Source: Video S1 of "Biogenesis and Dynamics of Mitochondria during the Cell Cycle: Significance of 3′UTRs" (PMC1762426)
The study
The authors use a rat liver cell line (clone 9, "C9") to ask when different mitochondrial components are made during the cell cycle, how this is controlled, and how mitochondria look and are arranged as cells divide.

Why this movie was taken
It is the live-imaging part of the work, following cell shape and mitochondria during mitosis. The cells stably express GFP fused to the mitochondrial targeting presequence of β-F1-ATPase, so GFP marks mitochondria; the exact clone is not stated for this movie. No drug treatment during filming is described. Left panel: phase contrast (cell shape). Right panel: GFP fluorescence of the same field, in greyscale (mitochondria). Cells were grown on glass and filmed on an inverted widefield microscope with a 40× objective, one image every 3 min. The methods state 20 frames (1 h), but this file has 14, so the total time covered is uncertain. No clock or scale bar is given.

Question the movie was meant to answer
Do cell shape and the form and distribution of mitochondria change during mitosis, and if so, how and when?

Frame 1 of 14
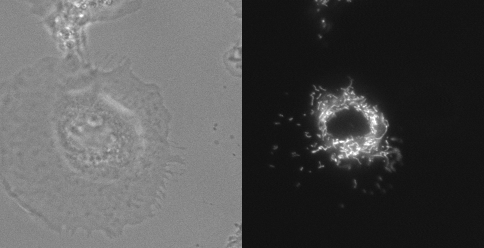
This rat liver (C9) cell is flat and firmly attached, in interphase or at most early prophase, with its mitochondria gathered around the nucleus. The β-F1-ATPase presequence carries GFP through the import machinery into the matrix, so the signal outlines mitochondria that have imported it. In mammalian cells generally, these organelles move on microtubules with kinesin and dynein, and their length reflects the balance between Drp1-driven fission and mitofusin/OPA1-driven fusion. At mitotic entry, Cdk1 activity typically remodels adhesions and the cortex, rebuilds microtubules into a spindle and promotes fission. The movie asks whether cell shape and mitochondria change together as this happens.

Here the cell still has a broad, thin lamella with fine spikes along its margin, so mitotic rounding has not begun. Rounded bodies within the nuclear region, probably nucleoli, and a sharply bounded GFP-free space suggest an intact nucleus, although phase contrast does not resolve the envelope or the state of the chromatin. Mitochondria form a dense perinuclear collar of short rods and some longer, curved tubules, while only isolated short pieces occupy the lamella. The population is therefore already partly fragmented, but whether that is preparation for division or this cell's ordinary state cannot be judged from one frame.

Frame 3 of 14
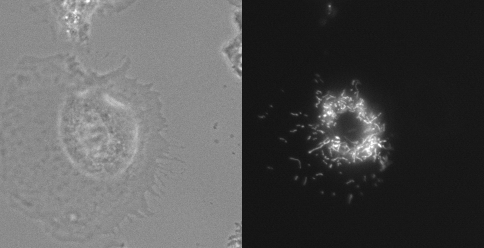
The cell is probably passing from prophase into prometaphase. The rounded nucleolus-like bodies, still present about 3 min ago, are gone, and coarse, streaky texture now fills the middle of the cell body. Nucleolar disassembly followed by nuclear envelope breakdown would explain this, though neither chromatin nor envelope is labelled.

The mitochondria-free space has become smaller and rounder, its once smooth border is ragged, and a few faint mitochondria now lie across it. Losing the nucleus as a barrier would let mitochondria move inward, leaving a zone probably kept clear by condensed chromosomes and the forming spindle; a thickening cell or focus shift could contribute.

The central cell body has gained a sharper phase-bright rim, so it is probably beginning to round up, while the lamella stays broadly spread with only slight retraction along its spiky margin. Short rods and some longer tubules persist, including in the lamella, so mitochondria are being rearranged without an obvious burst of fission.

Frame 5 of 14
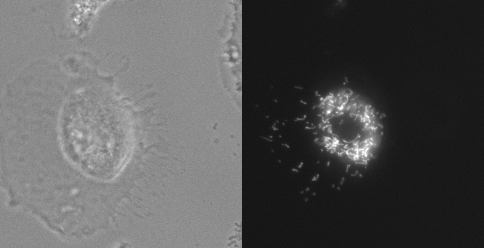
The cell is now rounding up while still tethered to the glass, consistent with prometaphase. On the side facing open glass, the thin lamella has drawn back over about 6 min, leaving fine strands that radiate outward. These are probably retraction fibres, membrane tethers that in other cultured cells stay attached at old adhesion sites while cortical actomyosin pulls the cell body inward. Rounding is lopsided: the opposite lamella remains broad.

The mitochondrial collar follows the cell body, becoming more compact and evenly rounded as its outer projections withdraw. The longest tubules seen earlier are no longer evident, and short, often curved pieces predominate. Fission could contribute, but bending, tilting out of focus and crowding in a thicker cell would look similar. The central clear zone changes shape but does not fill, and curved mitochondria skirt its edge, suggesting chromosomes and spindle still exclude them. No metaphase plate is discernible. Scattered short mitochondria remain in the spread lamella, so inward gathering is incomplete.

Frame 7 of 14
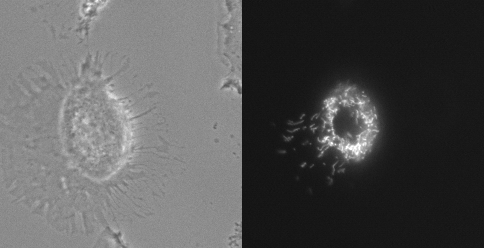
The cell is now rounding on all sides, as the broad lamella that had held out begins to withdraw too. Most of this happens in the last 3 min: its smooth margin gives way to radial folds and strands, probably forming retraction fibres as adhesions are remodelled and cortical actomyosin contracts. The cell body itself remains oval and tethered, so rounding is incomplete.

Lamellar mitochondria move toward the collar in the same interval, emptying the outer lamella; many now point roughly along the direction of withdrawal. This timing suggests that retracting cytoplasm carries them inward, though dynein on remaining microtubules could contribute, and 3 min sampling cannot separate the two. Several remain rods or short tubules, so gathering does not require complete fragmentation, and the case for a burst of fission weakens.

The collar still encloses a clear zone, with a few mitochondria at or across its edge, consistent with continued exclusion by chromosomes and spindle. Without a visible plate or anaphase separation, prometaphase or metaphase both remain possible.

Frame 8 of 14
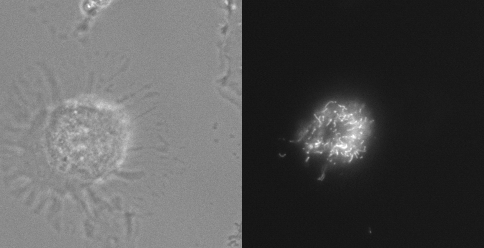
The cell completes most of its rounding in this one 3 min interval. The remaining broad lamella collapses, leaving thick radial strands, probably retraction fibres, around nearly the whole body, which turns from oval to almost circular. The body also widens toward the side where the lamella had held out, so tension there was probably unbalanced until those attachments gave way.

Nearly all lamellar mitochondria join the central mass. A few lag behind, including a drawn-out cluster trailing outward, as expected if withdrawing cytoplasm carries them along; motor transport remains possible.

The open ring becomes a more filled disc, with short rods and dots crossing a smaller, hazier centre. Mitochondria probably now lie above or below the spindle in a taller cell. Greater thickness and a shifted focal plane would produce this haze, so it does not show that the spindle stopped excluding them. Distinct rods and some curved tubules persist, so rounding has not required wholesale fragmentation. No plate or anaphase separation is visible.

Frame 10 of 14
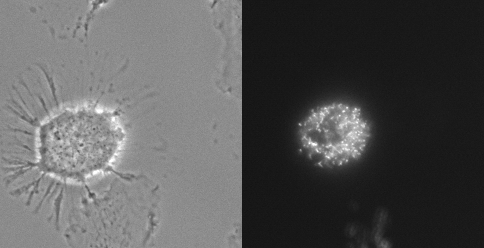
The cell finishes gathering its mitochondria and looks fully rounded, consistent with late prometaphase or metaphase. The last lamellar stragglers have joined the central mass, and a strong phase halo now borders the body. Its outline draws into corners where thick retraction fibres attach, so these fibres probably still bear tension against the contracting cortex.

Mitochondria shorten over the first 3 min, when many rods are still clear, then appear mostly as dots by the next image. This revives the case for fission, which in other mammalian cells is promoted by Cdk1-dependent activation of Drp1. However, the focal plane also moved: the mitochondria of a neighbouring flat cell blur in the same image, so upright or defocused rods could account for some of the dots.

An irregular clear zone persists, supporting continued exclusion by chromosomes and spindle, but no plate or anaphase separation is visible. Meanwhile, the neighbour probably extends its lamella toward the vacated glass, bringing mitochondria into view.

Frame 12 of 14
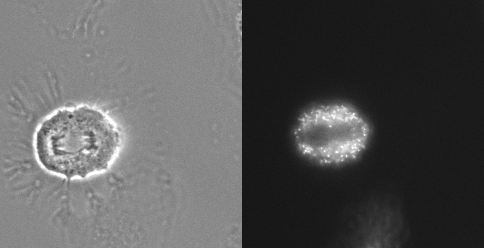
The cell has entered anaphase. About 3 min earlier, tangled chromosome-like texture formed a loose band across the middle of the cell, probably a metaphase plate seen roughly edge-on. Now two separate chromosome sets lie on either side of that line, about 40% of the cell length apart. Their arms trail toward the equator, as expected when kinetochores lead toward opposite poles. Cohesin cleavage by separase, after APC/C activation, is the known trigger. No cleavage furrow is visible yet.

The mitochondria-free zone stretches along the same axis, from a rounded patch around the plate to a long ellipse covering both chromosome sets and the midzone. This is the strongest evidence here that the spindle and chromosomes exclude mitochondria. Mitochondria crowd both flanks and cap one pole, but are sparser at the pole facing the lamella that retracted last. A furrow across this axis would probably give each daughter a share, though perhaps not an equal one. This need not mean that they are free: in HeLa cells actin, probably through Myo19, keeps mitochondria from running to the poles in anaphase (PMC4228054).

Short rods reappear before anaphase, so the earlier dots were at least partly a focus effect; rods and dots now coexist. The retraction fibres blur as focus rises into the taller cell, so their loss cannot be judged.

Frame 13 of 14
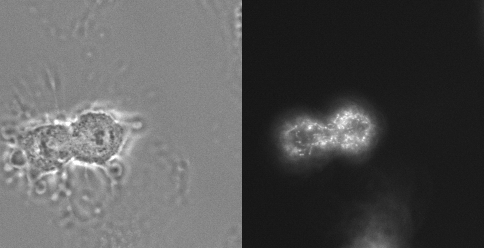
The cell is in cytokinesis. Within one 3 min step the oval anaphase cell lengthens along its spindle axis and pinches into two lobes of similar size. In animal cells generally, the spindle midzone and astral microtubules position active RhoA at the equator, where it builds a contractile actomyosin ring. A dark curved bar in one lobe and a dark patch in the other are probably the chromosome sets. They lie about 1.6 times as far apart as in the previous image, so late anaphase separation and furrowing overlap.

Rounded blebs appear around the outer ends and lower margins. They probably form where cortical pressure pushes membrane off a weakened cortex, and they contain no resolvable mitochondria.

The long mitochondria-free zone has become one clear area per lobe, around each probable chromosome set, while mitochondria occupy both lobes and the still-wide neck. The furrow has probably pressed the flanking populations together as it divides them, which fits passive sharing. Short rods and dots coexist with a few thin tubules or aligned chains, so regrowth by fusion is possible, but the shifted focus may simply reveal them.

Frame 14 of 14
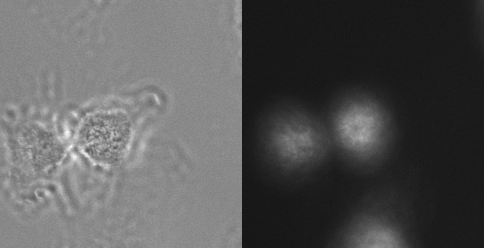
The furrow closes almost completely in this 3 min step, splitting the cell into two rounded daughters that meet at a narrow neck. The contractile actomyosin ring has probably compressed the spindle midzone into an intercellular bridge. The daughters also move apart, their mitochondrial masses ending about 40% farther from each other. Final separation by abscission, which in mammalian cells usually takes much longer and needs ESCRT-III, is not shown.

Each daughter inherits a large mitochondrial mass, and the once-bright neck is now a dim gap. Closure has therefore probably pushed or carried mitochondria out of the equator to both sides, completing the sharing expected from their flanking position. A few could remain in the bridge unseen, because focus has been lost. Blur spreads the GFP signal but largely preserves its sum, and the dimmer daughter holds roughly 41–44% of the total, much as its lobe did one image earlier. The shares are therefore probably comparable but somewhat unequal. Neither fusion nor refilling of the clear zones can be judged.

Several blebs are no longer distinct, while a blunt protrusion at one daughter's outer end enlarges. It could be a growing bleb or the first step of respreading; both daughters otherwise remain rounded.

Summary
At the nominal 3 min interval, this C9 cell goes from flat to two connected daughters in about 39 min. It begins spread, with a perinuclear collar of mitochondrial rods and tubules. Nucleolus-like bodies disappear by 6 min, suggesting prometaphase. One side of the lamella retracts by 12 min; the other holds until 18–21 min, then collapses, leaving probable retraction fibres. Cortical actomyosin and adhesion remodelling probably drive this rounding.

Lamellar mitochondria come in with the withdrawing cytoplasm and finish gathering by 27 min. The longest tubules become rarer and dots predominate at 27 min, but rods persist. A loose, probable metaphase plate is visible at 30 min and separated chromosome sets at 33 min. Mitochondria then flank an elongated clear zone, probably excluded by chromosomes and spindle, and are sparse at only one pole. The furrow pinches the cell at 36 min and narrows it to a thin neck by 39 min, with a mitochondrial mass in each daughter. Crowding around the spindle, followed by cleavage across it, can explain sharing without active sorting. Actin could still help: in HeLa cells Myo19 loss makes mitochondrial partitioning asymmetric (PMC4228054). Abscission and respreading are not shown.

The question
Yes, for this cell: shape and mitochondrial distribution change together. The movie answers this part clearly. Frames 1, 5, 7 and 8 show lamellar withdrawal with inward gathering, frame 12 shows flanking mitochondria at anaphase, and frames 13–14 show their division between daughters. Summed GFP puts roughly 41–44% in one daughter.

It answers the question about form only partly. Long collar tubules are less evident by frame 5, but isolated lamellar mitochondria show no consistent shortening through frame 7, and some curved tubules are still visible in frame 8. Dots dominate in frame 10, but crowding, tilt and focus changes could exaggerate shortening. Rods reappear before anaphase, and frame 14 is too blurred to judge recovery. The movie does not test mechanism, and one cell cannot establish typical timing or how equal inheritance usually is.

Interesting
1. The anaphase axis points roughly toward the side where the lamella persisted longest and then collapsed fastest, and lies across the long axis of the oval body seen before rounding (frames 5, 7, 8, 12). Body shape is therefore an unlikely cue. In other cultured cells, rapidly retracting edges and their retraction fibres guide the spindle (PMC4910015). Confidence is low from one division. Test with asymmetric micropatterns, labelled tubulin and laser cutting of fibres.

2. The mitochondria-free zone changes from nuclear to spindle-like shape and lengthens as chromosomes separate (frames 1, 5, 12). Exclusion is well supported, but whether microtubules, chromosomes or spindle-associated membranes cause it is unknown. Test with confocal imaging of mitochondria, tubulin, chromatin and ER, and acute microtubule depolymerization.

3. Inward gathering occurs while rods remain distinct (frames 7–8), before dots predominate, so it may not require complete fragmentation. By metaphase in other cells, mitotic kinases have released mitochondria from microtubules (PMC11076292), which would favour cytoplasmic withdrawal over motors if release comes this early. Confidence is moderate for gathering with rods, low for later fission. Drp1 inhibition with fast z-stacks would test whether gathering and sharing survive without fission; dynein and myosin II inhibition, timed after mitotic entry, would help separate transport from cytoplasmic withdrawal.

